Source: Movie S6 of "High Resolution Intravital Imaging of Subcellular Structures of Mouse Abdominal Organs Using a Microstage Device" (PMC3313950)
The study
The authors built a "microstage", a small metal support on which part of an organ is lifted slightly off the body, intended to limit motion from breathing and heartbeat. They test it with a laser scanning microscope and a thin stick-type objective in living, anaesthetised transgenic mice.

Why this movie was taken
It is a test of extended imaging, in the exposed liver of an adult GFP-LC3 mouse. Left, green: liver cells expressing GFP-LC3, which marks autophagic membranes (phagophores and autophagosomes) as dots. Right, red: vasculature of the same field, labelled by an intravenous near-infrared AngioSense probe (680 or 750; not specified for this movie). Single focal plane; one image every 60 s for the first 20 min, then every 10 min up to 120 min, so the time step changes. Focus and sideways drift were corrected by hand when needed; distorted frames were removed and the rest aligned and cropped, so frames are not evenly spaced. No clock is printed. Scale bar 20 µm.

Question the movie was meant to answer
How well can the same liver field, its cells, GFP-LC3 signal and vessels, be followed over two hours?

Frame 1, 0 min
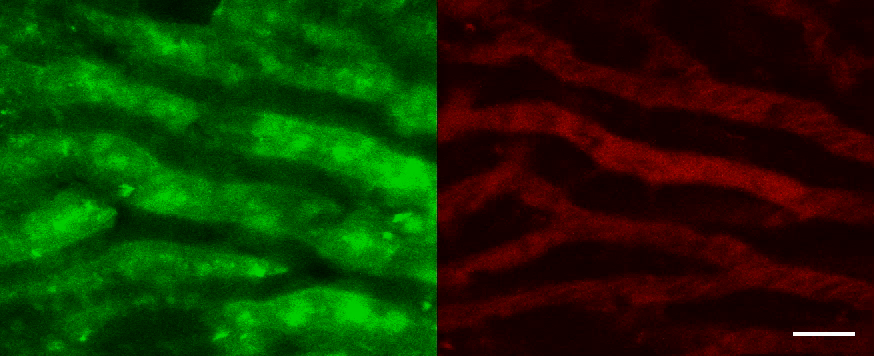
Hepatocytes here form plates about one cell thick, with sinusoids between them, so nearly every cell borders blood. Sinusoidal endothelium normally lets plasma solutes through to the hepatocytes, which take up, process and export them. Hepatocytes also recycle their own cytoplasm: a phagophore closes around cargo as an autophagosome, which then fuses with lysosomes. LC3 is diffuse until it is lipidated onto these membranes, where GFP-LC3 appears as dots. Dot number reflects the balance of formation and clearance, so a snapshot cannot give autophagic flux. The movie tests whether one field of living liver can be followed for two hours.

At the start, the tissue is perfused and orderly. AngioSense fills branching, connected sinusoids roughly 10 µm wide that match the GFP-poor gaps between plates, and faint oblique striping within them suggests unlabelled blood cells moving during the scan. Most GFP-LC3 is diffuse, suggesting a largely unlipidated pool. The broad bright patches, about 8 µm across, are probably hepatocyte nuclei, where GFP-LC3 is known to accumulate. The few compact spots, about 2–4 µm, are large for single autophagosomes; they could be clusters, aggregates or autofluorescent lysosomal material. Basal autophagy is plausible, but this frame alone does not establish it.

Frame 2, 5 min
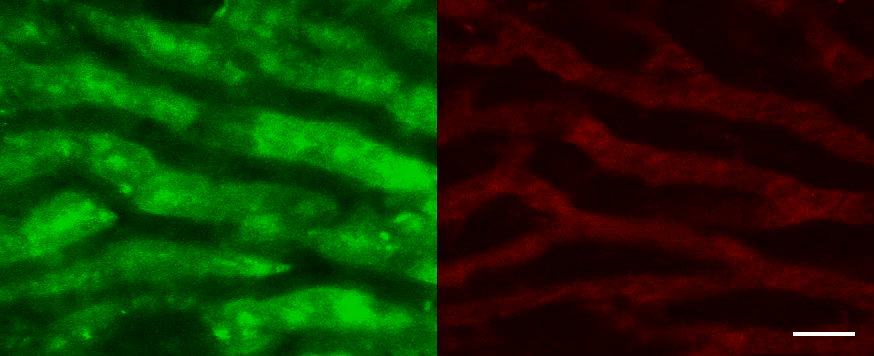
The liver keeps its plate-and-sinusoid architecture over these five minutes, but the AngioSense signal within the blood space falls unevenly. The central sinusoid, brightest at the start, loses about 40%, while its neighbours lose roughly 15–25%. Its stretch before the central bend is now very faint, although the gap between hepatocyte plates is still there. That argues against collapse of the channel. AngioSense probes are large molecules (70 or 250 kDa by version; PMC4225609) that should stay in plasma for some time, and clearance would dim all channels alike, so clearance alone is an unlikely cause. Blood cells may be displacing labelled plasma as flow is redistributed among branches, but bleaching or a small focus shift could contribute. A slight change in depth would also explain the altered outline of the junction further along this sinusoid.

The hepatocytes show no clear wave of new GFP-LC3 dots. Their diffuse pool and most broad, probably nuclear patches persist, as do several compact spots, while a few spots fade or change shape. With the plane possibly shifted, these small differences cannot be read as autophagosomes forming or being cleared.

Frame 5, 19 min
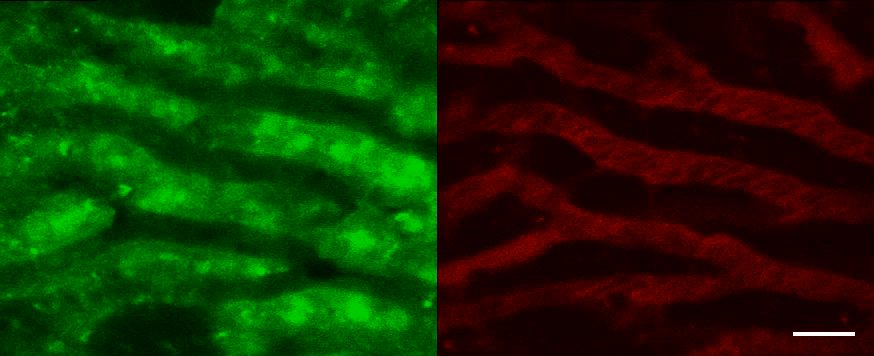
The liver is still perfused at 19 min: AngioSense again fills the central sinusoid and its neighbours, and the oblique striping is clearer than before, consistent with unlabelled blood cells crossing the scan. The recovery is not steady. The lower branching sinusoid brightens by 10 min while the central one stays dim, the lower one fades by 14 min, and both are bright at 19 min. This reversal makes bleaching or probe clearance, which run one way, poor explanations for the earlier dimming. Changing plasma and blood-cell content among branches remains possible, but shifting focus probably contributes, because a short cross-link between sinusoids comes and goes.

Between 14 and 19 min the hepatocytes show more small GFP-LC3 spots, especially in the plates at one side, and sharper round, probably nuclear patches. Nuclei would not multiply in minutes, so the optical section has probably moved. Some spots could be new autophagosomes, but this step cannot show induction.

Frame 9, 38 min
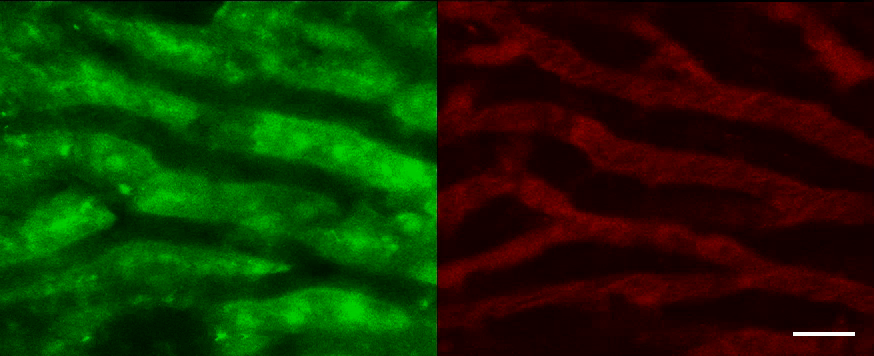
Blood content becomes patchier within a single sinusoid while the plate-and-sinusoid architecture holds. Around the central sinusoid's upper bend, AngioSense is nearly continuous until 24 min, is broken by a gap roughly 5 µm wide at 29 min, and has a wider break further along the channel at 34 min. By 38 min this stretch is dimly refilled, with an abrupt step to brighter plasma. Packed red cells or a slowed leukocyte could exclude labelled plasma this locally. Sinusoidal blood normally moves far between images this widely spaced, so the two gaps need not be one moving plug. Nearby channels stay filled, arguing against a general loss of perfusion.

The cross-link to the lower sinusoid becomes clearer, through filling or a change in depth. Hepatocytes keep their diffuse GFP-LC3, but fine spots and nuclear patches blur together while a few compact spots remain. That joint loss of detail favours a focus shift over autophagosome clearance.

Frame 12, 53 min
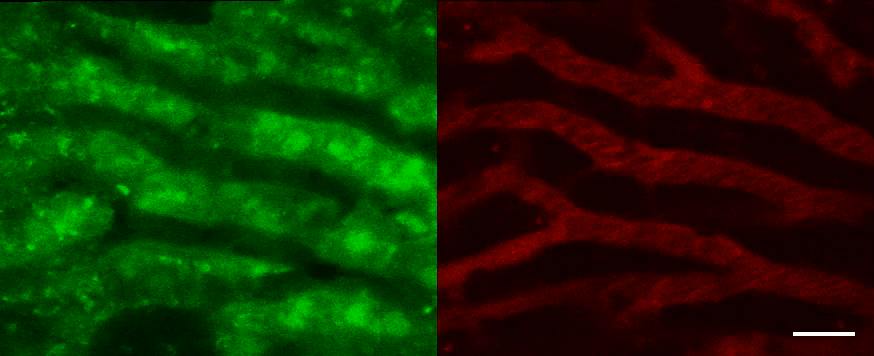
The sinusoids stay open and perfused, and the patchy stretch at the central sinusoid's upper bend evens out. The abrupt plasma step is gone by 48 min, and by 53 min AngioSense runs continuously through the bend, with fine oblique streaks consistent with moving blood cells. Whatever excluded plasma there was therefore temporary, which argues against a lasting plug or a closed channel.

The hepatocytes' apparent gain in GFP-LC3 dots is probably optical. Fine spots are sharper at 43 and 53 min and softer at 48, mostly in the plates at one side, while the cross-link between sinusoids does the reverse. Two alternating depths explain both, so the clearer cross-link noted at 38 min was more likely depth than filling. The diffuse GFP-LC3 itself has slowly lost about 12% since the start, even comparing only the sharp frames at 0, 19 and 53 min. Bleaching is a likelier cause than autophagy, because the sharp frames show no matching gain in dots.

A small AngioSense-channel spot within a plate beside the central sinusoid is visible at 43 and 53 min. It was there at 0, 19 and 24 min too, so it is a lasting object that leaves the plane, perhaps probe taken up by a cell or an autofluorescent lysosome.

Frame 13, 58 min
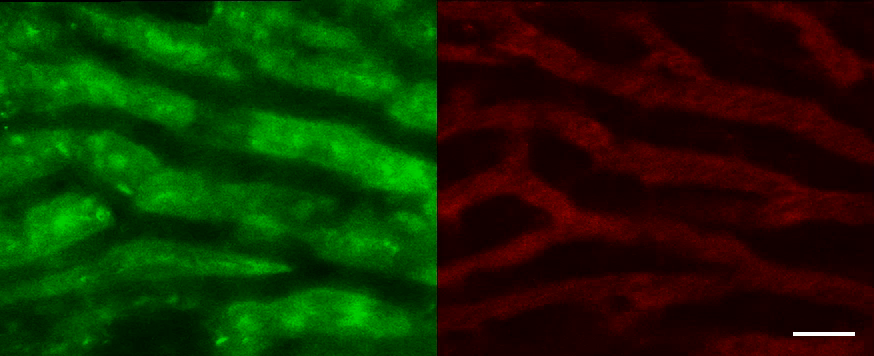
The liver remains perfused, and most of this change is again probably depth rather than physiology. As the cross-link between the central and lower sinusoids returns, hepatocyte nuclear patches and fine GFP-LC3 spots blur, the pairing seen in earlier swings. AngioSense also dims across most channels and its oblique streaks weaken, but the sinusoids stay connected and similarly wide, so this does not show slowed flow or probe loss.

A brighter stretch with an abrupt end reappears at the central sinusoid's upper bend, much like the step at 38 min. Its return near the cross-link's depth means the step may partly reflect how the vessel crosses the optical plane, so my claim that temporary plasma exclusion caused it was too firm.

One hepatocyte beside the sinusoid junction shows a ring-like GFP-LC3 spot a few micrometres wide. It could be a large LC3-positive vacuole or the rim around a lipid droplet. A similar ring or bright spot lay at this place at 5–14 min, when the section was also soft, and was not distinct at 19 or 53 min, so it is probably a lasting structure brought back into the plane rather than one formed now.

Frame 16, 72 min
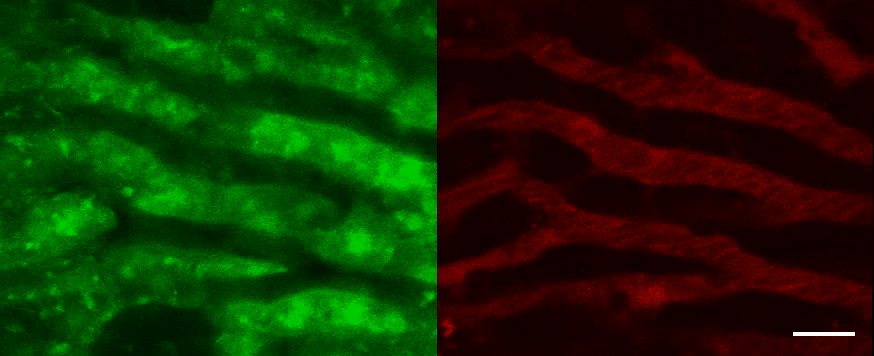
The hepatocytes show a sudden rise in GFP-LC3 detail, but it is better explained by depth than by an autophagic burst. Their signal stays soft through 67 min; by 72 min, plates on one side show many small spots, while broad patches about 8 µm wide, probably nuclei, sharpen elsewhere. The cross-link between sinusoids disappears in the same step, repeating the earlier pairing. The plates' diffuse GFP-LC3 also brightens by about 6%, ending its slow decline. Forming autophagosomes would only gather existing GFP-LC3 into dots, so this too points to a changed plane. Some dots could still be new autophagosomes.

The ring-like GFP-LC3 structure beside the junction persists at 62 min, looks more compact at 67 and is no longer distinct at 72. Because it shows when the cross-link does, its loss with the plane change does not show clearance or lysosomal fusion. A compact spot at the junction's edge behaves the opposite way, almost vanishing at 67 min and returning at 72, so it probably lies at the other depth.

The sinusoids remain perfused. AngioSense around the central bend is dim and interrupted at 67 min, then continuous at 72, with oblique streaks consistent with moving blood cells. Variable plasma filling may contribute, but a lasting blockage is unlikely.

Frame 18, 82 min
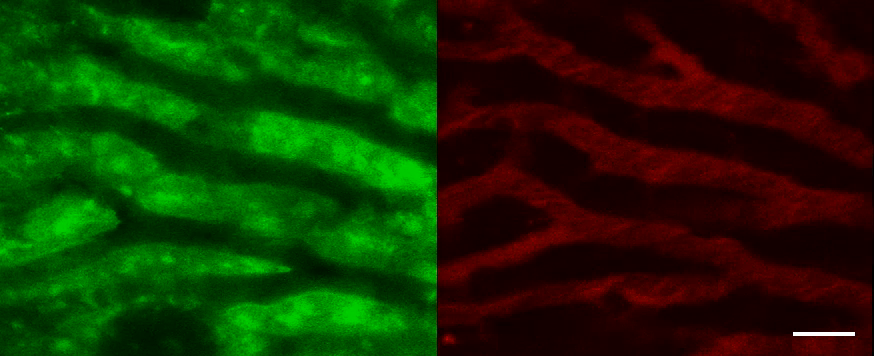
The sinusoids show two kinds of plasma exclusion here: brief gaps and one that stays. At 77 min AngioSense is interrupted in one arm of the junction (about 10 µm), in the lowest sinusoid, and along a vessel at the field's edge; by 82 min these stretches are filled again, though the edge vessel stays dim. Passing blood cells are a reasonable cause, although shifting depth could contribute. A dark notch about 6 µm wide on the side of the lowest sinusoid is different. It has been at the same spot since the first frame, at both depths, and at 24 and 58–67 min plasma could be seen almost all round it. That is too long for a freely flowing cell; an attached cell, such as a Kupffer cell or adherent leukocyte, or a strut of tissue are possibilities.

The hepatocytes keep their plates, and their diffuse GFP-LC3 is back at its starting brightness, so the earlier fading was not lasting loss of the protein. Fine spots soften as the cross-link faintly returns, so depth again explains the loss better than autophagosome clearance. A compact GFP-channel spot at the junction's edge elongates and then dims while remaining in place. It may lie in a sinusoid-lining cell, so its GFP-LC3 identity is uncertain.

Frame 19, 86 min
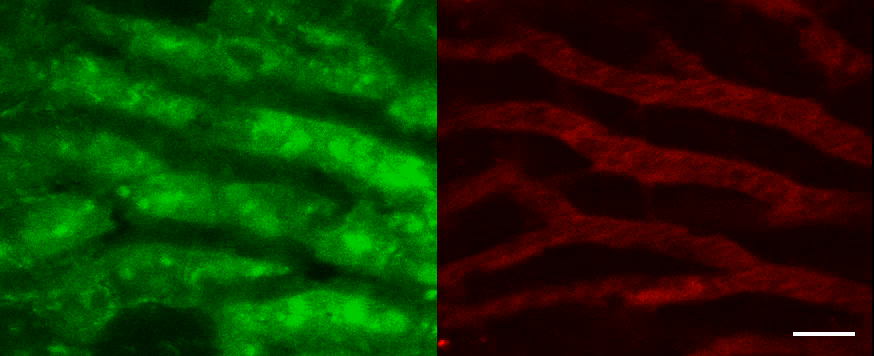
The liver stays perfused, and most of what changes is again probably depth. The cross-link below the central sinusoid vanishes as hepatocyte nuclear patches and fine GFP-LC3 spots become more distinct in several plates, so the extra dots do not show an autophagic burst. The two upper sinusoids carry AngioSense continuously, with clear oblique streaks consistent with moving blood cells, while a side branch above them and the junction's upper arm dim, as vessels leaving the optical plane would. A GFP-bright rim now outlines a gap in the upper hepatocyte plate where that branch runs.

The lowest sinusoid goes against this trend. Beside the dark notch, which is still in place, its AngioSense brightens by about 40% into a smooth stretch. Plasma carrying few red cells would look like this; the notch may be diverting cells, but slower flow is also possible.

The compact GFP-channel spot at the junction's edge is rounder in the same place, so its earlier dimming was not clearance. A second spot beside it, at the neighbouring hepatocyte's margin, sharpens too. It was also distinct at 19 and 72 min, so it was probably brought into focus rather than newly formed.

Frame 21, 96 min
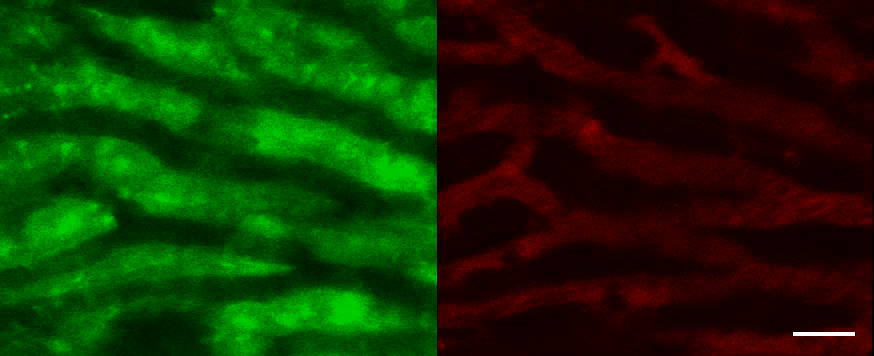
The liver keeps its open, perfused sinusoids, and the main change is another shift in depth, mostly after 91 min. The cross-link from the central sinusoid to the junction reappears, and fine GFP-LC3 spots blur. One probable hepatocyte nucleus disappears from its plate while another patch becomes distinct nearby. Different levels of the same cells explain this; autophagosome clearance would not remove a nucleus. AngioSense dims and its streaks look weaker in the same step, so slower flow cannot be inferred. The brighter stretch at the central bend also returns, further tying it to this depth. The smooth bright plasma beside the lowest sinusoid's notch fades earlier, already by 91 min, before the large depth change, so its filling did vary.

The notch itself stays clear at 91 and 96 min. An attached cell or protruding tissue fits better than passing blood cells.

The compact GFP-channel spot at the junction's edge looks slightly weaker at 96 min but stays in place, while a bright spot reappears inside the hepatocyte across the sinusoid, where the ring-like structure lay at 58–67 min. That structure was therefore hidden by depth rather than cleared.

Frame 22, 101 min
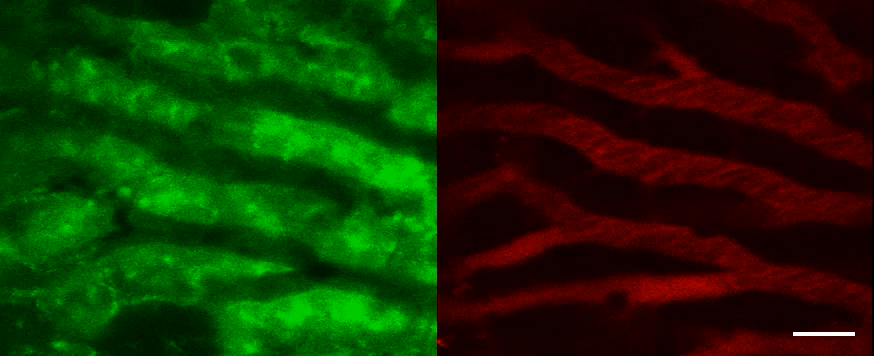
The liver remains perfused, and another depth shift explains most of this change. The cross-link between the central sinusoid and the junction fades as AngioSense outlines and fine GFP-LC3 detail sharpen, so neither faster flow nor induced autophagy can be inferred. The compact spot at the junction's edge sharpens in the same place and its neighbour returns, again showing that fading here was not clearance.

The blood itself differs between channels. The upper sinusoids are strongly streaked, consistent with moving blood cells, whereas the lowest one and an arm of the junction carry smoother, brighter AngioSense. In the lowest sinusoid the bright stretch is about 30 µm long and starts at the notch, on the same side as the bright filling at 86 min. These channels may hold plasma with fewer red cells, since cells divide unevenly at branches, and the notch may add to this; slower flow is also possible. The notch persists at this depth too, favouring an attached cell or protruding tissue.

A thin, beaded GFP-channel line again borders hepatocytes near the lowest sinusoid, as at 86–91 min, along the edge of a rounded area lacking GFP-LC3. It could follow a bile canaliculus or a lining cell, so it need not mark autophagosomes.

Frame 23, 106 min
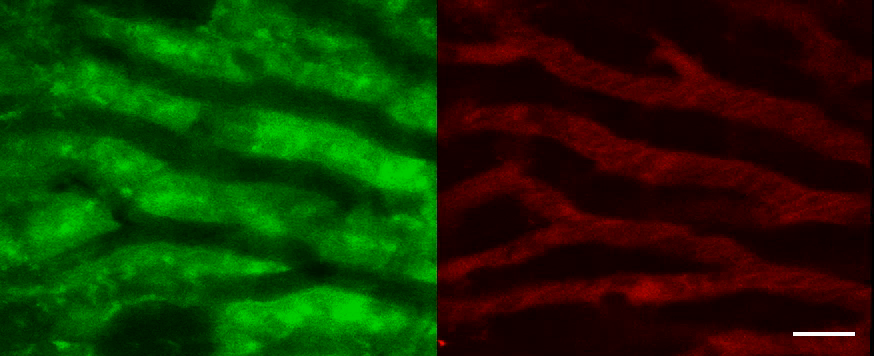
The liver's sinusoids stay open, and blood content evens out among them. At 101 min the lowest sinusoid and one arm of the junction held smoother, brighter AngioSense; both are now dimmer by about a quarter to a third and finely streaked like their neighbours, as if red cells had re-entered plasma-rich channels. The difference I linked to uneven division of cells at branches was therefore temporary, not a fixed property of those branches. Depth also contributes, because the cross-link from the central sinusoid faintly returns, but the central one loses only about 5%.

The notch in the lowest sinusoid remains in place, still favouring an attached cell or protruding tissue. A short bright patch remains beside it, the end of the earlier bright stretch nearest the notch, so plasma with few red cells may linger there longest.

The hepatocytes' fine GFP-LC3 spots soften. The compact spot at the junction's edge holds its brightness, but its neighbour merges into the surrounding signal and the beaded line becomes less distinct. Loss of some spots and not others, together with the cross-link's return, again fits a small depth change better than general autophagosome clearance.

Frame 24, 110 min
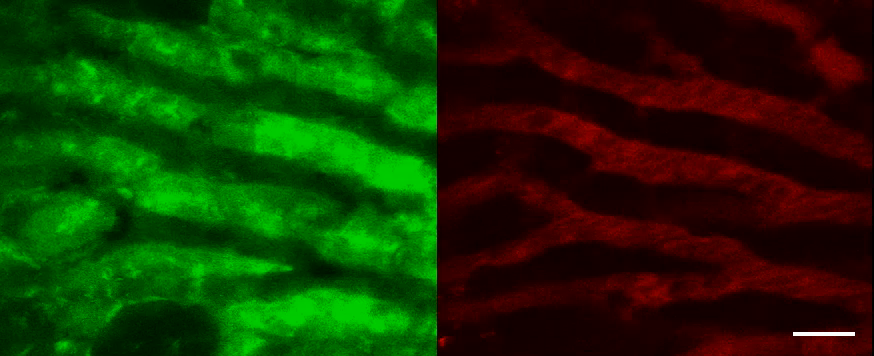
The liver stays perfused, and this step again looks mainly like a change of depth. The cross-link and the side branch above the upper sinusoid fade while a vessel at the field's edge comes into view. Fine GFP-LC3 spots sharpen in several plates.

Hepatocytes in the central plate look about 15% brighter, but the GFP-channel signal rises by about 10% across the plates and even over the sinusoids. Lipidation would concentrate existing GFP-LC3 into dots rather than raise whole cells, and new protein would not brighten the blood space, so a more favourable plane or more detected light is likelier than induced autophagy. A small round gap in the upper plate, already outlined at 86–101 min, contains AngioSense and lies where the side branch ran, so it is probably that vessel cut across.

Blood content beside the lowest sinusoid's notch becomes mottled, with the bright patch broken by dark gaps. Blood cells entering a plasma pocket could do this, but depth may contribute.

The rounded area below the plates, present since the first frame, lacks both GFP-LC3 and AngioSense, so it is not a plasma-filled vessel. At nearly 40 µm across, it seems too wide for a single weakly expressing hepatocyte.

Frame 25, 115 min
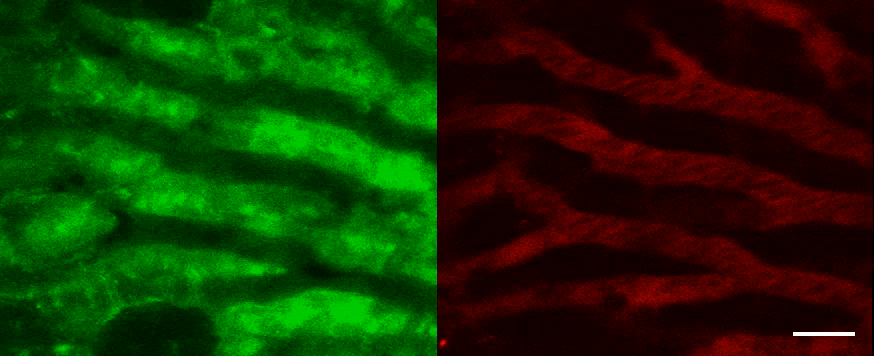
The liver stays perfused, and blood in the lowest sinusoid evens out around an obstacle that stays put. The mottled AngioSense patch beside the notch gives way to smoother, finely streaked filling, so its dark gaps were temporary, as passing blood cells or a depth change would make them. The notch is still there, which keeps an attached cell or protruding tissue the best explanations.

The side branch above the upper sinusoid fills in again, overlapping the small gap in the hepatocyte plate. That supports reading the gap as this vessel in section, and the branch's earlier fading as loss from the plane rather than closure.

Hepatocytes in the central plate lose a little of their GFP-LC3 brightness, while fine lines sharpen near the lowest sinusoid and spots soften elsewhere. This mixed change suggests slight tilt or uneven tissue movement, not just two depths as I had implied. It shows no coordinated rise or loss of autophagosomes. The rounded area lacking both signals persists, so it is not a passing blood cell.

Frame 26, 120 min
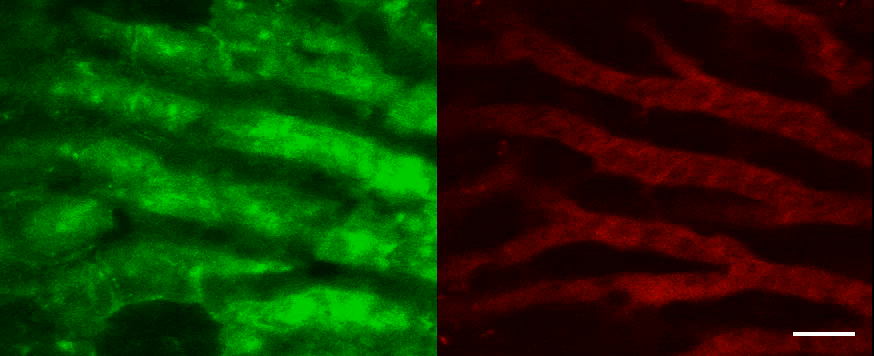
The liver ends the movie still perfused, with the same plates and sinusoids, while blood in the junction's continuation becomes more uneven. AngioSense there breaks into patches around a rounded dark spot about 5 µm wide, plausibly a blood cell excluding plasma, and streaks in the central sinusoid coarsen. The lowest sinusoid fills again with smooth, bright AngioSense beside its notch, as at 86 and 101 min. Such filling recurs at this place, perhaps because the obstacle affects how red cells pass. Slower flow is possible, but one frame cannot measure speed.

Depth shifts too: the cross-link fades, and fine GFP-channel lines sharpen across hepatocyte plates, probably at cell borders or bile canaliculi. Small AngioSense-channel spots stay visible within the plate beside the central sinusoid, where one has come and gone since the start. The notch and the rounded area lacking both signals persist.

Hepatocytes show no sustained gain or loss of GFP-LC3 dots across the series; dot number follows the depth rather than the time, though changing depth could hide a modest trend. Because the frames are unevenly spaced, durations read from labels are unreliable.

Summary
Hepatocytes form plates bordered by sinusoids, so plasma reaches most cells. They recycle cytoplasm through autophagosomes, whose membranes carry lipidated LC3.

From 0 to 120 min the main plates and sinusoids persist and the tissue stays perfused. AngioSense fades and recovers within branches, as at 5–19 and 77–82 min. This argues against steady probe loss and fits changing blood content combined with changes in depth. A dark notch in the lowest sinusoid stays in place from the first frame to the last.

Most GFP-LC3 stays diffuse. It dims by about 13% to 67 min and is back at its starting level by 82, which fits bleaching or optics better than loss of protein. Dots sharpen at 53 and 72 min and blur at 58 and 96 min. Across the movie, dot number falls as a vascular cross-link appears and shows no trend with time, so depth explains it better than autophagosome turnover.

Times are frame labels. On the stated schedule, at most ten frames follow the first 20 min. If each of the 26 frames is one acquisition, those labelled 0–72 min probably all belong to those 20 min.

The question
Partly. The same tissue is clearly followable: frames at 0, 53, 82, 106 and 120 min share plates, main sinusoids and junctions, and several hepatocytes remain recognisable. The diffuse GFP-LC3 signal and AngioSense are still usable at the end.

Individual GFP-LC3 dots are not reliably followable. Some larger structures are re-identifiable, but only when the plane returns: the compact spot at the junction's edge nearly vanishes at 67 min and is back at 72, and a ring or spot in the neighbouring hepatocyte shows at 5–14, 58–67 and 96 min. Spacing also limits tracking, since dots can form and clear between images ten minutes apart. The movie shows neither sustained induction nor loss, cannot measure flux, and has no unstaged control. In the paper's shorter liver comparison (Movie S2), tissue without the microstage shows zigzag distortion that is much reduced with it, though some frames there still streak; that does not test two hours.

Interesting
1. Sinusoids differ transiently in AngioSense content. Smooth, bright filling recurs beside the lowest sinusoid's notch, as at 86, 101 and 120 min, and fades between. Red cells may divide unevenly at branches or around the notch, or flow may vary. Confidence is low to moderate because depth also changes. Fast line scans with labelled red cells, within short z-stacks, would test this.

2. The notch, about 6 µm wide, is present at 0 min and remains at 120, moving little and at times almost surrounded by plasma. Nothing shows it arriving. I am fairly sure it is not a freely flowing cell, but unsure whether it is an attached cell or a strut of tissue. Labelling Kupffer cells (F4/80 or CLEC4F), neutrophils (Ly6G) and endothelium would help.

3. A rounded area at the field's lower edge lacks both signals from the first frame to the last, with a sharper border when the dots are sharp. At nearly 40 µm wide, and cut off by the field's edge, it seems large for one weakly expressing hepatocyte. Several such cells, an unfilled space or out-of-plane tissue are possible; confidence is low. A z-stack with membrane, nuclear and lipid dyes would distinguish them.

